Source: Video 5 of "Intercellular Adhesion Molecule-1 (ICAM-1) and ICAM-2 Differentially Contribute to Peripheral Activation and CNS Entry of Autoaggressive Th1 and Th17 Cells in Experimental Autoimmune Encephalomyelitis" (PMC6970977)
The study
The authors ask what the adhesion molecules ICAM-1 and ICAM-2 do in T-cell activation and in T-cell entry into the central nervous system in EAE, a mouse model of multiple sclerosis.

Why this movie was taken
It is the wild-type recipient, to be compared with a mouse lacking both molecules. Myelin-specific CD4+ T cells polarised in vitro to Th1 or Th17 were dye-labelled, mixed 1:1 and infused through the carotid artery into a C57BL/6J mouse at EAE onset (day 12 post-immunization). Two-photon imaging of cervical spinal cord post-capillary venules, single panel. Orange: vessel endothelium (endoglin antibody, per the methods). Blue/cyan and green: the two T-cell types; the matching figure has Th1 blue and Th17 green, but dyes were swapped between experiments, so this is not certain here. Scan field 350 × 350 µm, depth 130 µm, 15 z-planes 4 µm apart, one frame per 20 s; printed clock 00:00 to 12:00 (min:s). Scale bar length not stated for this movie.

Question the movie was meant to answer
How do the two T-cell types behave in these vessels over time, and do they differ?

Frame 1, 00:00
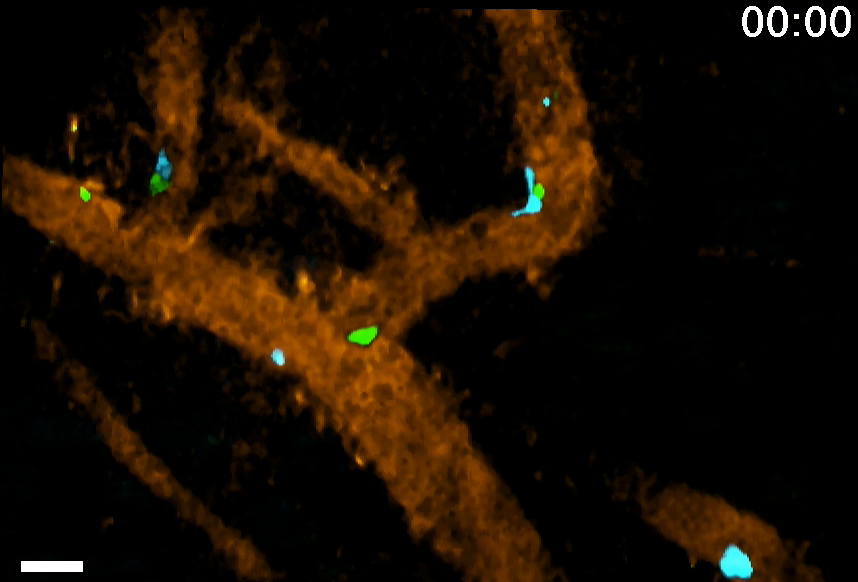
Post-capillary venules of the inflamed cervical cord, outlined by endoglin antibody on their endothelium, are the gate through which myelin-specific T cells enter the CNS in EAE. In other work, arriving effector T cells are captured from flow, arrest through α4-integrin binding VCAM-1 and LFA-1 binding ICAM-1, then polarise and crawl on endothelial ICAM-1 and ICAM-2, often against flow, seeking a site to cross. This wild-type mouse has both ICAMs, so it sets the baseline for how Th1 and Th17 cells, infused together, use that wall. I call the cells probable Th1 and probable Th17, following the matching figure; the dyes may be swapped.

Both populations are already associated with the venules, in small numbers. A probable Th17 cell lies elongated where a side branch joins the main venule. In the curved branch, a probable Th1 cell extends two thin arms beside a smaller probable Th17 cell, a shape that suggests adhesion and polarisation rather than passive flow. Other cells are compact, including a probable Th1 cell at the main venule's edge, which may be adherent but not polarised, or partly outside. One projected frame cannot separate arrest from crawling, or luminal from perivascular position, so no difference between subsets can be claimed yet.

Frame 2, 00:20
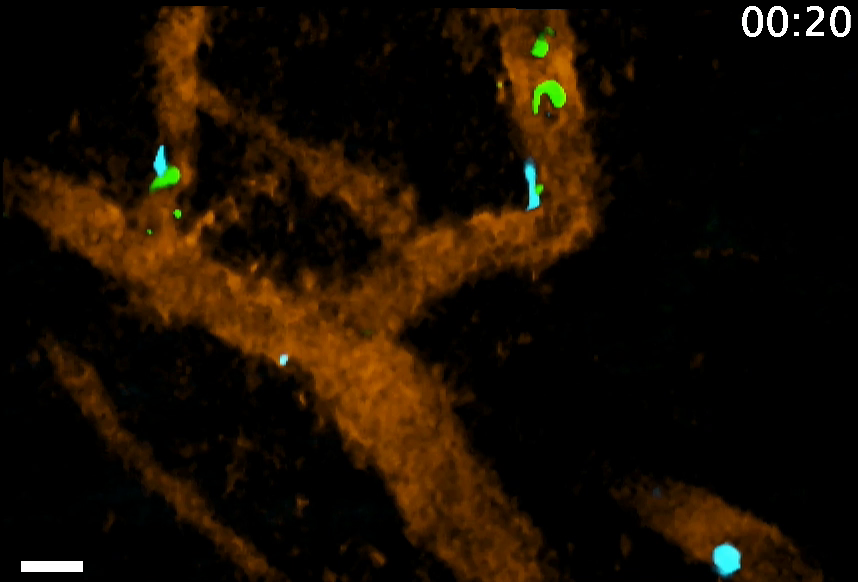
The venule wall holds most of these T cells from one frame to the next, and one of them is polarising along it. The probable Th1 cell at the bend has withdrawn its side arm and stretched into a rod about 20 µm long against the wall, the shape a T cell takes before it crawls, though its body has barely moved. The mixed pair in the narrow branch and the compact probable Th1 cells also stay to within a few micrometres; the one in the separate vessel has shifted about 4 µm, fast enough to be early crawling if it continues.

The elongated probable Th17 cell at the branch junction has almost gone, leaving a faint trace where it lay. A residue in place favours a cell that slipped out of the imaged depth as the cord moved, a known problem in this preparation (PMC5387098), over one released into the blood, but a single step cannot decide. The small probable Th17 signal in the main venule is lost with the same two readings. Two probable Th17 cells have appeared in the curved branch, one hooked as if spreading on the wall. Delivery by flow and return into focus look alike at 20 s per frame, so none of this yet counts as turnover or as a subset difference.

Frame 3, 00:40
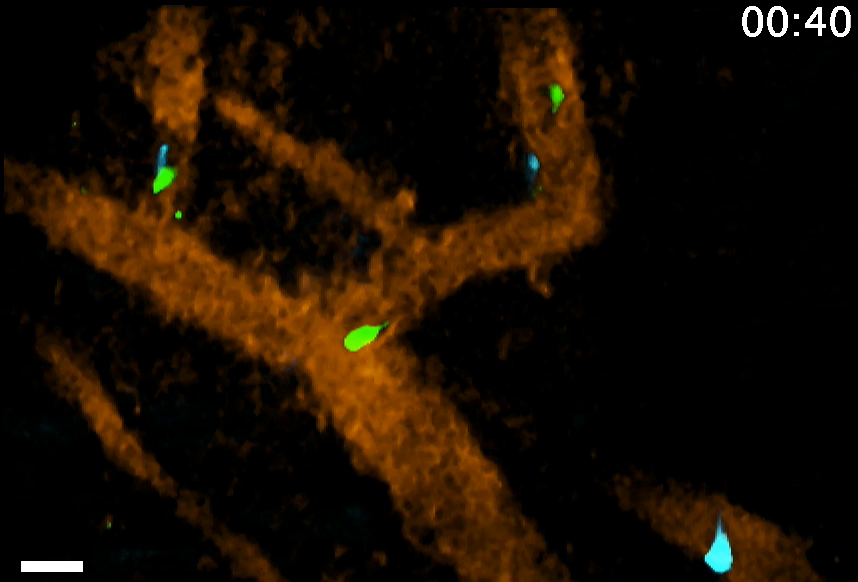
The probable Th17 cell at the branch junction is still held by the wall. A bright, teardrop-shaped cell lies where the elongated one was at 00:00 and where a faint trace remained at 00:20, so it is most likely one cell that was briefly out of the imaged depth; a new arrival at the same spot is less likely. Its thin tail points into the side branch, as expected of a polarised T cell trailing a uropod, or of one anchored by a membrane tether against flow.

The probable Th1 cell in the separate vessel is probably already crawling: it has moved about 8 µm since 00:00 (12 µm/min, if the image spans 350 µm) and now extends a tapered process across the vessel. The probable Th1 cell at the bend has dimmed, but what remains lies several micrometres further along the curved branch than its centre did, so it too may be advancing, or only its front may be in focus. The small Th1 cell at the main venule's edge is reduced to a faint trace. The mixed pair in the narrow branch persists. In the curved branch one probable Th17 cell is out of view and the hooked one is replaced by a compact cell, perhaps the same. Both subsets show arrest, and probable Th1 cells show the first hint of movement.

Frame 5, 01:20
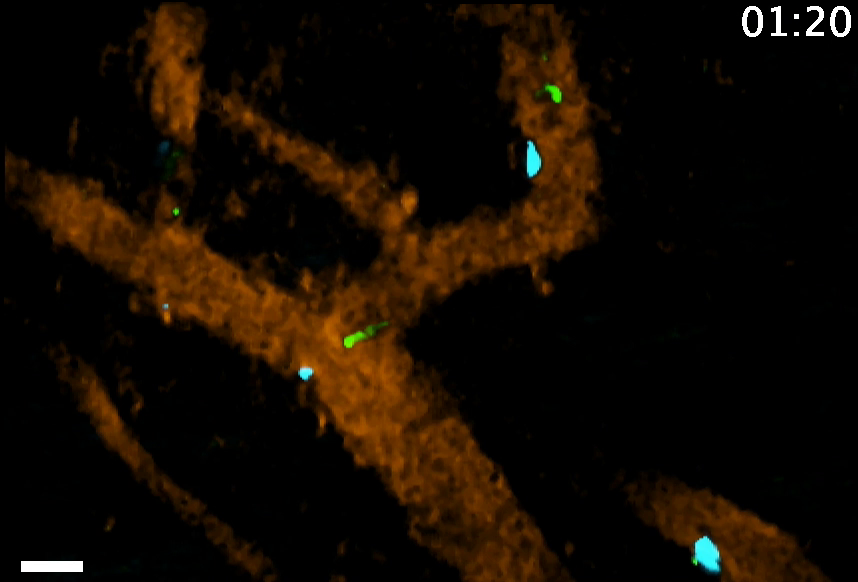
Crawling has begun, mainly among the probable Th1 cells. Compared with 00:00, the one at the bend has moved about 15 µm along the curved branch, the one at the main venule's edge about 13 µm toward the junction, and the one in the separate vessel about 12 µm along its wall. These are 9–11 µm/min, within the 8–15 µm/min reported for T cells crawling inside cervical cord venules in EAE (PMC5387098), and far below rolling speeds. The last cell has also retracted its tapered process and rounded up, so it remodels its shape while it moves.

The mixed pair in the narrow branch has crept several micrometres away from the main venule before dimming, which suggests that a probable Th17 cell moves too. Two probable Th17 cells are seen again in the curved branch at 01:00; the outer one has approached the arched one by about 7 µm, while the arched one keeps its place.

The probable Th17 cell at the junction stays anchored, becoming thinner with its tail still reaching into the side branch. So the same wall holds some cells firmly while others crawl. Repeated brief dimming and return at or near the expected place points to depth shift, not detachment. No crossing is evident.

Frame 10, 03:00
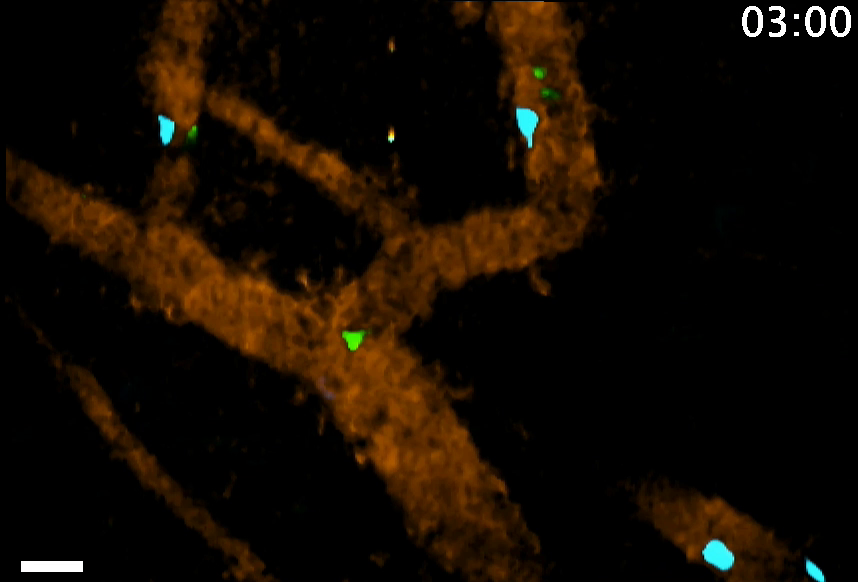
Crawling is now sustained in both subsets. The probable Th1 cell from the bend moves steadily along one wall of the curved branch, away from the main venule, covering about 15 µm in 100 s (9 µm/min). A thin tail trails behind it, as in a polarised T cell pulling in its uropod. The one at the main venule's edge elongates and advances about 10 µm past the junction, then fades. In other work such crawling uses β2-integrin on endothelial ICAM-1 and ICAM-2 (PMC10204262); flow direction is not visible, so upstream movement cannot be judged.

In the narrow branch the mixed pair climbs together, the probable Th17 cell by about 14 µm since 01:40, as it separates from its Th1 neighbour and takes the opposite wall. In the curved branch one probable Th17 cell slides about 10 µm toward its rounded companion, which stays put. The larger Th1 cell in the separate vessel stops near 02:00 and turns back, retracing about 7 µm. A T cell that reverses along one vessel is steering itself, not being carried, and a second, smaller Th1 cell enters that vessel from 02:40.

The Th17 cell at the junction changes shape but stays put, almost vanishing once and returning to the same spot, which supports focus loss over detachment. Crossing remains unproven.

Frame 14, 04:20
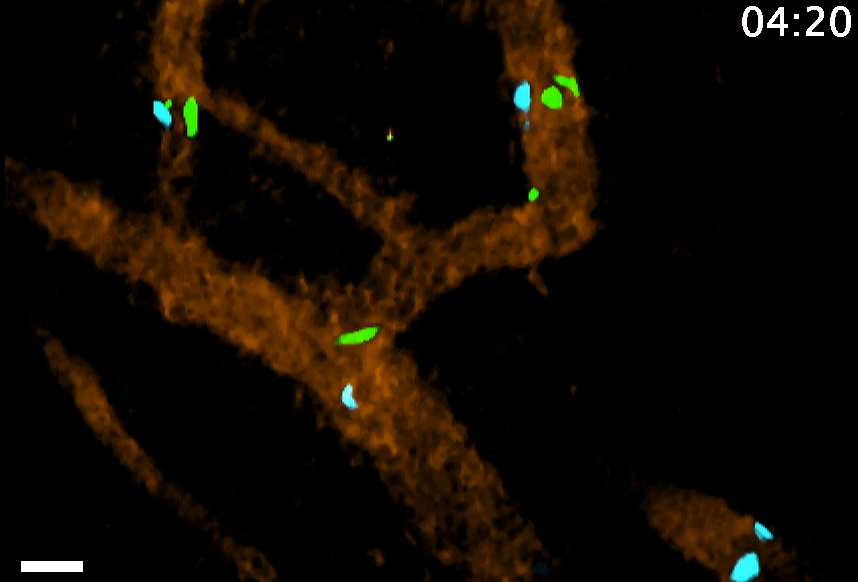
Crawling is now the commonest behaviour among these arrested T cells, and its direction differs from cell to cell. In the separate vessel, the larger probable Th1 cell continues its return for about 13 µm (10 µm/min). A second, smaller one travels the opposite way at roughly twice that speed, with one frame in which it is not seen. If both are luminal, flow alone cannot be pushing them, so at least one is probably crawling upstream under its own power; T cells crawling with and against flow have been seen in cervical cord venules in EAE (PMC5387098). The probable Th1 cell in the curved branch continues at about 8 µm/min, its tail thinning to a separate-looking speck. The one at the main venule's edge reappears and creeps inward about 10 µm.

Probable Th17 cells move too. The one that had approached the round cell in the curved branch now passes it and stretches onto the opposite, outer wall, about 9 µm in 60 s, while the round cell stays. In the narrow branch both members of the mixed pair climb about 7 µm at the same pace on opposite walls. The junction cell stays anchored, its brief split probably a thin waist dropping from focus rather than division. A small Th17 signal holds at the bend. No crossing is evident.

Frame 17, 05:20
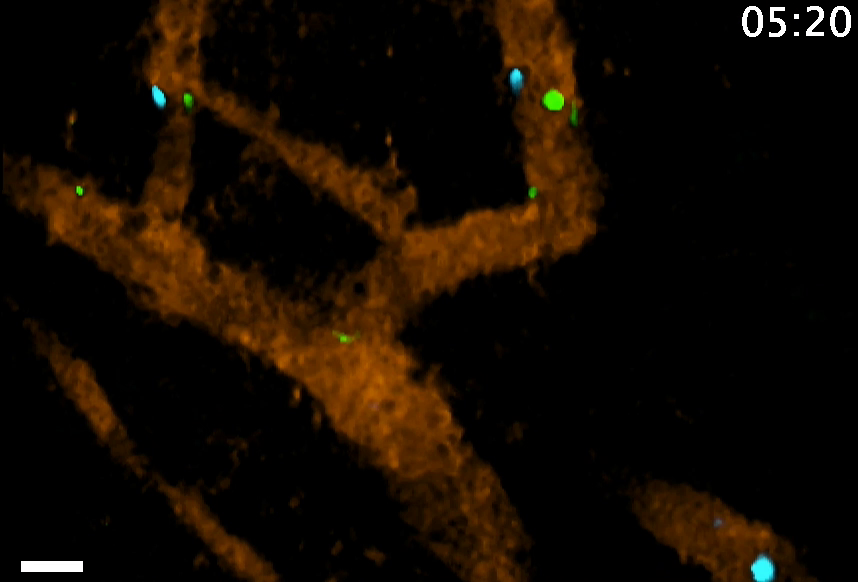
The wall is guiding some T cells in opposite directions while holding others still. In the separate vessel, the smaller probable Th1 cell can be followed throughout, travelling about 18 µm in 60 s as it dims, while its larger neighbour moves about 7 µm the other way. This strengthens the case for self-driven crawling, against flow for at least one if both are luminal. In the curved branch, the probable Th1 cell continues away from the main venule at about 7 µm/min. The slender Th17 cell, now on the opposite wall, thins to a strand and moves about 14 µm toward the bend, passing the round Th17 cell, which stays put. The mixed pair in the narrow branch keeps climbing slowly, its Th1 member by about 7 µm.

The junction Th17 cell thins to a dim strip, and the probable Th1 cell beside it rounds up and then dims. A faint trace of the Th1 cell persists about 12 µm further along the main venule than at 04:20, so it is probably still crawling, on a deeper part of the wall or out of focus, and has not detached. At 04:40 another probable Th1 cell shows briefly in the far part of the same venule, at the field edge; whether it adheres there or passes by is not yet clear. Crossing is unproven, and no subset difference is established.

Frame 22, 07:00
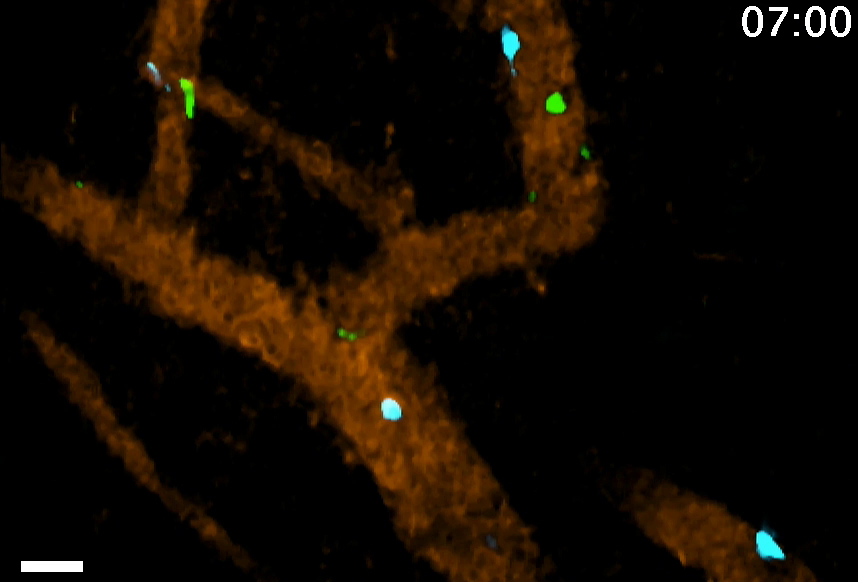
Two probable Th1 cells now crawl toward each other along the main venule. The one beside the junction brightens again just beyond its last faint trace and moves about 8 µm away from the junction. The one glimpsed in the far part of the venule at 04:40 is seen again, dimly, at 06:00 and 07:00, if it is one cell about 19 µm nearer the junction (8 µm/min). In a single stretch of vessel flow has one direction, so if both are luminal one of them crawls against it.

The curved branch shows the same opposition. The slender probable Th17 cell slides about 15 µm along the outer wall toward the main venule, while the probable Th1 cell on the opposite wall goes about 15 µm the other way, trailing a tail like a uropod. The Th17 cell hugs the outline and could be perivascular. The round Th17 cell between them stays arrested.

The larger Th1 cell in the separate vessel turns back again at about 06:00, crossing to the other side of the vessel before retracing about 8 µm, so it probably crawls around the inside of the wall. Its smaller neighbour is not seen again. In the narrow branch, the Th1 cell climbs about 10 µm and stretches thin near a side-branch point. Its Th17 neighbour slips back slightly before climbing again. The junction Th17 cell lengthens and fades in place. No crossing is evident, and speeds overlap between subsets.

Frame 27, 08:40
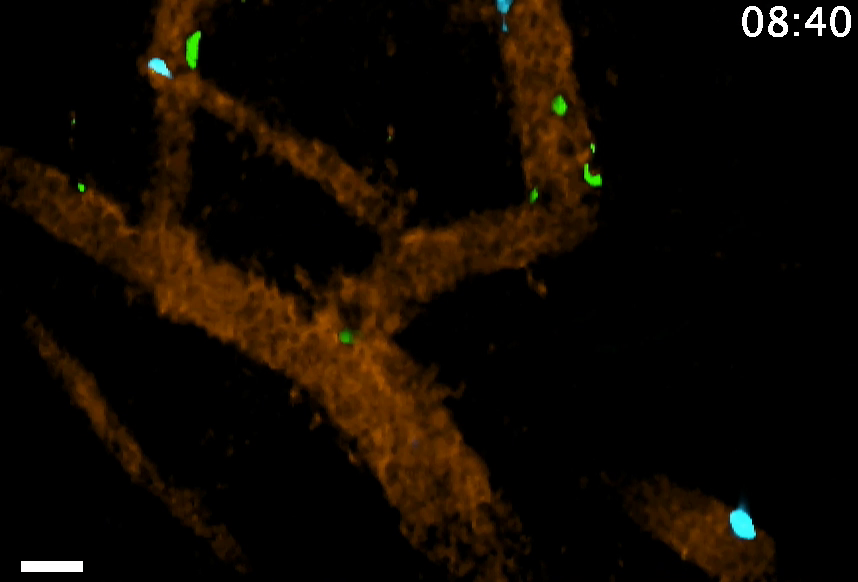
Crawling is sustained in both subsets, and each also has cells that stay fixed. The fastest clear crawler in this interval is a probable Th17 cell: in the narrow branch it leaves its Th1 neighbour and climbs about 20 µm along the wall in 100 s (12 µm/min). That neighbour, which had been climbing too, now stops where a small side stub leaves the vessel and lies across the wall with one end toward the stub, as if probing it. So two cells at the same level of one vessel behave differently, which suggests that the cell's own adhesive or polarity state, or a local cue such as the branch point, decides whether it moves.

In the main venule the two opposed probable Th1 cells close to about 40 µm. The one from the junction fades, reappears dimmer and has moved about 14 µm further by 08:20, so it may be crawling deeper around the wall; the other is bright again at 08:20, about 14 µm nearer the junction. Both lie within the endothelial outline and travel at about 11 µm/min in opposite directions, so if luminal they cannot both be carried by flow.

The Th1 cell in the curved branch, trailing its tail, begins to leave the field, and the one in the separate vessel advances about 14 µm. The slender Th17 cell moves about 11 µm and bends into a hook as it nears the bend, still hugging the outline. The round Th17 cell stays arrested, and the junction one brightens and dims in place. Crossing remains unproven.

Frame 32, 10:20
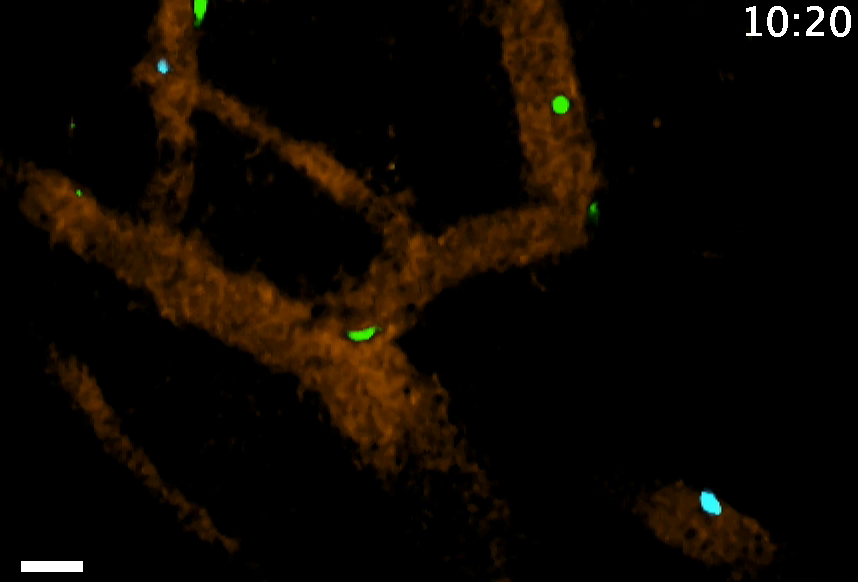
The junction Th17 cell, which so far has changed shape around one spot, is probably starting to move. Its centre shifts about 6 µm toward the crotch of the branch while the vessel stays put, and it changes from a compact spot to a crescent, as if flattening along the wall. This could be slow crawling or spreading, though brightness swings from focus make its shape uncertain.

Crawling persists elsewhere in both subsets. The Th1 cell in the separate vessel covers about 15 µm without pausing (9 µm/min). The slender Th17 cell stretches to nearly 20 µm, then moves about 13 µm down the outer wall to the bend. It dims at the endothelial edge, compatible with perivascular position or focus loss, so crossing is not shown. The narrow-branch Th17 and curved-branch Th1 cells follow the vessels to the field edge, where the latter exits.

The round Th17 cell remains arrested, and the Th1 cell at the side stub of the narrow branch has rounded up and moved only about 1 µm, a pause in a cell that had been crawling. The faint main-venule Th1 cell creeps on until 09:20 and then disappears before that stretch of endothelium fades, so its fate is unknown; its opposite number is not seen again.

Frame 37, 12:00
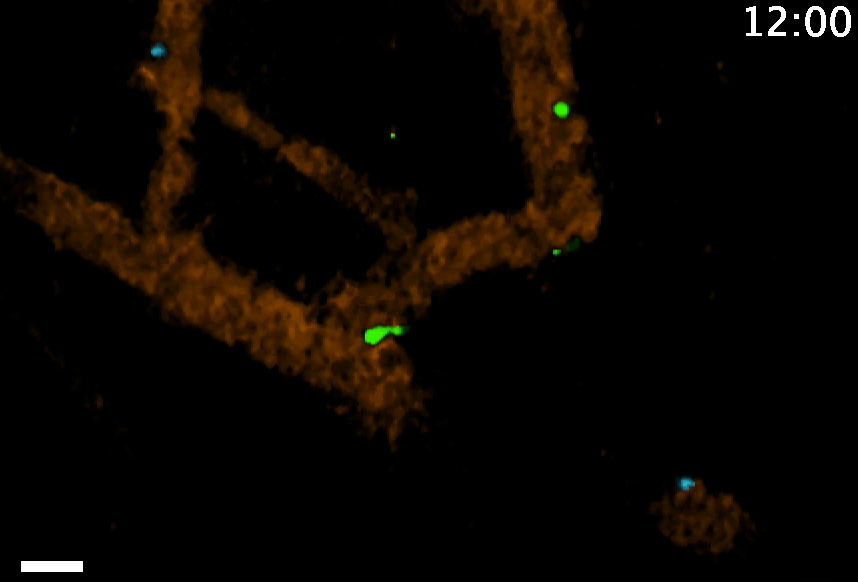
The inflamed wall still supports both firm hold and crawling at the end of the movie. The slender probable Th17 cell has now rounded the bend, moving about 20 µm along the outer wall (12 µm/min). It stays just at or outside the endoglin outline, perhaps perivascular, and dims, so no crossing is shown. The probable Th1 cell in the separate vessel advances about 12 µm by 11:40, then dims together with its endothelium as focus drifts.

The junction Th17 cell makes another slow shift of about 7 µm and extends a thin process toward the side branch. Because body and process point the same way, the process is probably a leading protrusion, not a uropod, but a tether is possible. The narrow-branch Th1 cell ends its pause of about three and a half minutes at the side stub, elongates and creeps about 6 µm onward, so its arrest was a stop between two bouts of crawling. The Th17 cell ahead of it exits the field. The round Th17 cell stays fixed.

Both subsets thus arrest, polarise and crawl at overlapping speeds on this ICAM-sufficient wall, in too few cells to show a difference.

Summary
Inflamed venule endothelium holds T cells against flow, and arrested cells polarise and crawl; in other work α4-integrin–VCAM-1 binding supports arrest, and β2-integrin binding to ICAM-1 and ICAM-2 supports polarisation and crawling against flow (PMC10204262). Distances assume a 350 µm image width. Crawling is under way from the first 80 s: by 01:20 three probable Th1 cells had moved about 12–15 µm. The one from the bend kept about 9 µm/min along the curved branch until it left the field near 08:40–09:00. The main-venule one crawled about 70 µm past the junction before it was lost after 09:20. The one in the separate vessel kept moving at 8–9 µm/min but reversed twice, near 02:00 and 06:00. A mixed pair climbed the narrow branch; its Th1 cell paused at a side stub from about 07:20 to 10:40 while the Th17 cell went ahead and left. A slender Th17 cell moved from the far end of the curved branch (00:20), past a round, nearly fixed Th17 cell, around the bend (12:00), about 9 µm/min. The junction Th17 cell changed shape around one spot, then shifted about 14 µm after 08:40. Most disappearances were losses of focus. No crossing was demonstrated.

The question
The movie answers it partly. Both subsets adhere, polarise and crawl at overlapping average speeds, mostly 4–9 µm/min for Th1, with one small cell near 18 µm/min (02:40 to 05:20), and 8–9 µm/min for the two moving Th17 cells. Most are close to the 8–15 µm/min published for crawling in cervical cord venules (PMC5387098). Prolonged arrest was clearest in two Th17 cells, the junction cell (00:00 to 08:40) and the round cell (00:20 to 12:00), while every Th1 cell tracked for long moved. That is a hint, not a subset difference: the cells are few, the dye assignment is uncertain, and focus drift hides cells and endothelium, especially by 12:00. In the companion movie of the ICAM-1/-2-deficient mouse, the few cells followed moved more slowly, up to roughly 4 µm/min, but one field per genotype cannot show dependence on either ICAM.

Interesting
First, T cells travel in opposite directions in the same vessel. The best case is two Th1 cells within the main venule outline that approach to about 40 µm (06:00 to 08:20); the second is seen only intermittently, so its identity is likely, not certain. The curved branch shows the same (04:20 to 08:40), though there the outline-hugging Th17 cell could be perivascular. If they are luminal, one of each pair moves upstream. Flow tracers and unprojected z-stacks with a lumen dye would test it.

Second, the Th1 cell in the separate vessel reverses twice without slowing for long, changing side of the vessel as it turns. It may be searching the wall for an exit site, as reversal of a crawling T cell has been seen before (PMC5387098). I am sure of the reversals, not of the purpose. Longer three-dimensional tracks, related to junctions and to later crossing, would test it.

Third, two cells stop or turn near branch points: the junction Th17 cell, which holds and then extends a process (12:00), and the narrow-branch Th1 cell, which pauses at a side stub. Low shear or dense adhesion ligand at branches might hold them, but chance is plausible with two cells. Mapping shear and VCAM-1 or ICAM-1 against dwell times in many cells, with randomised tracks and swapped dyes, would help.

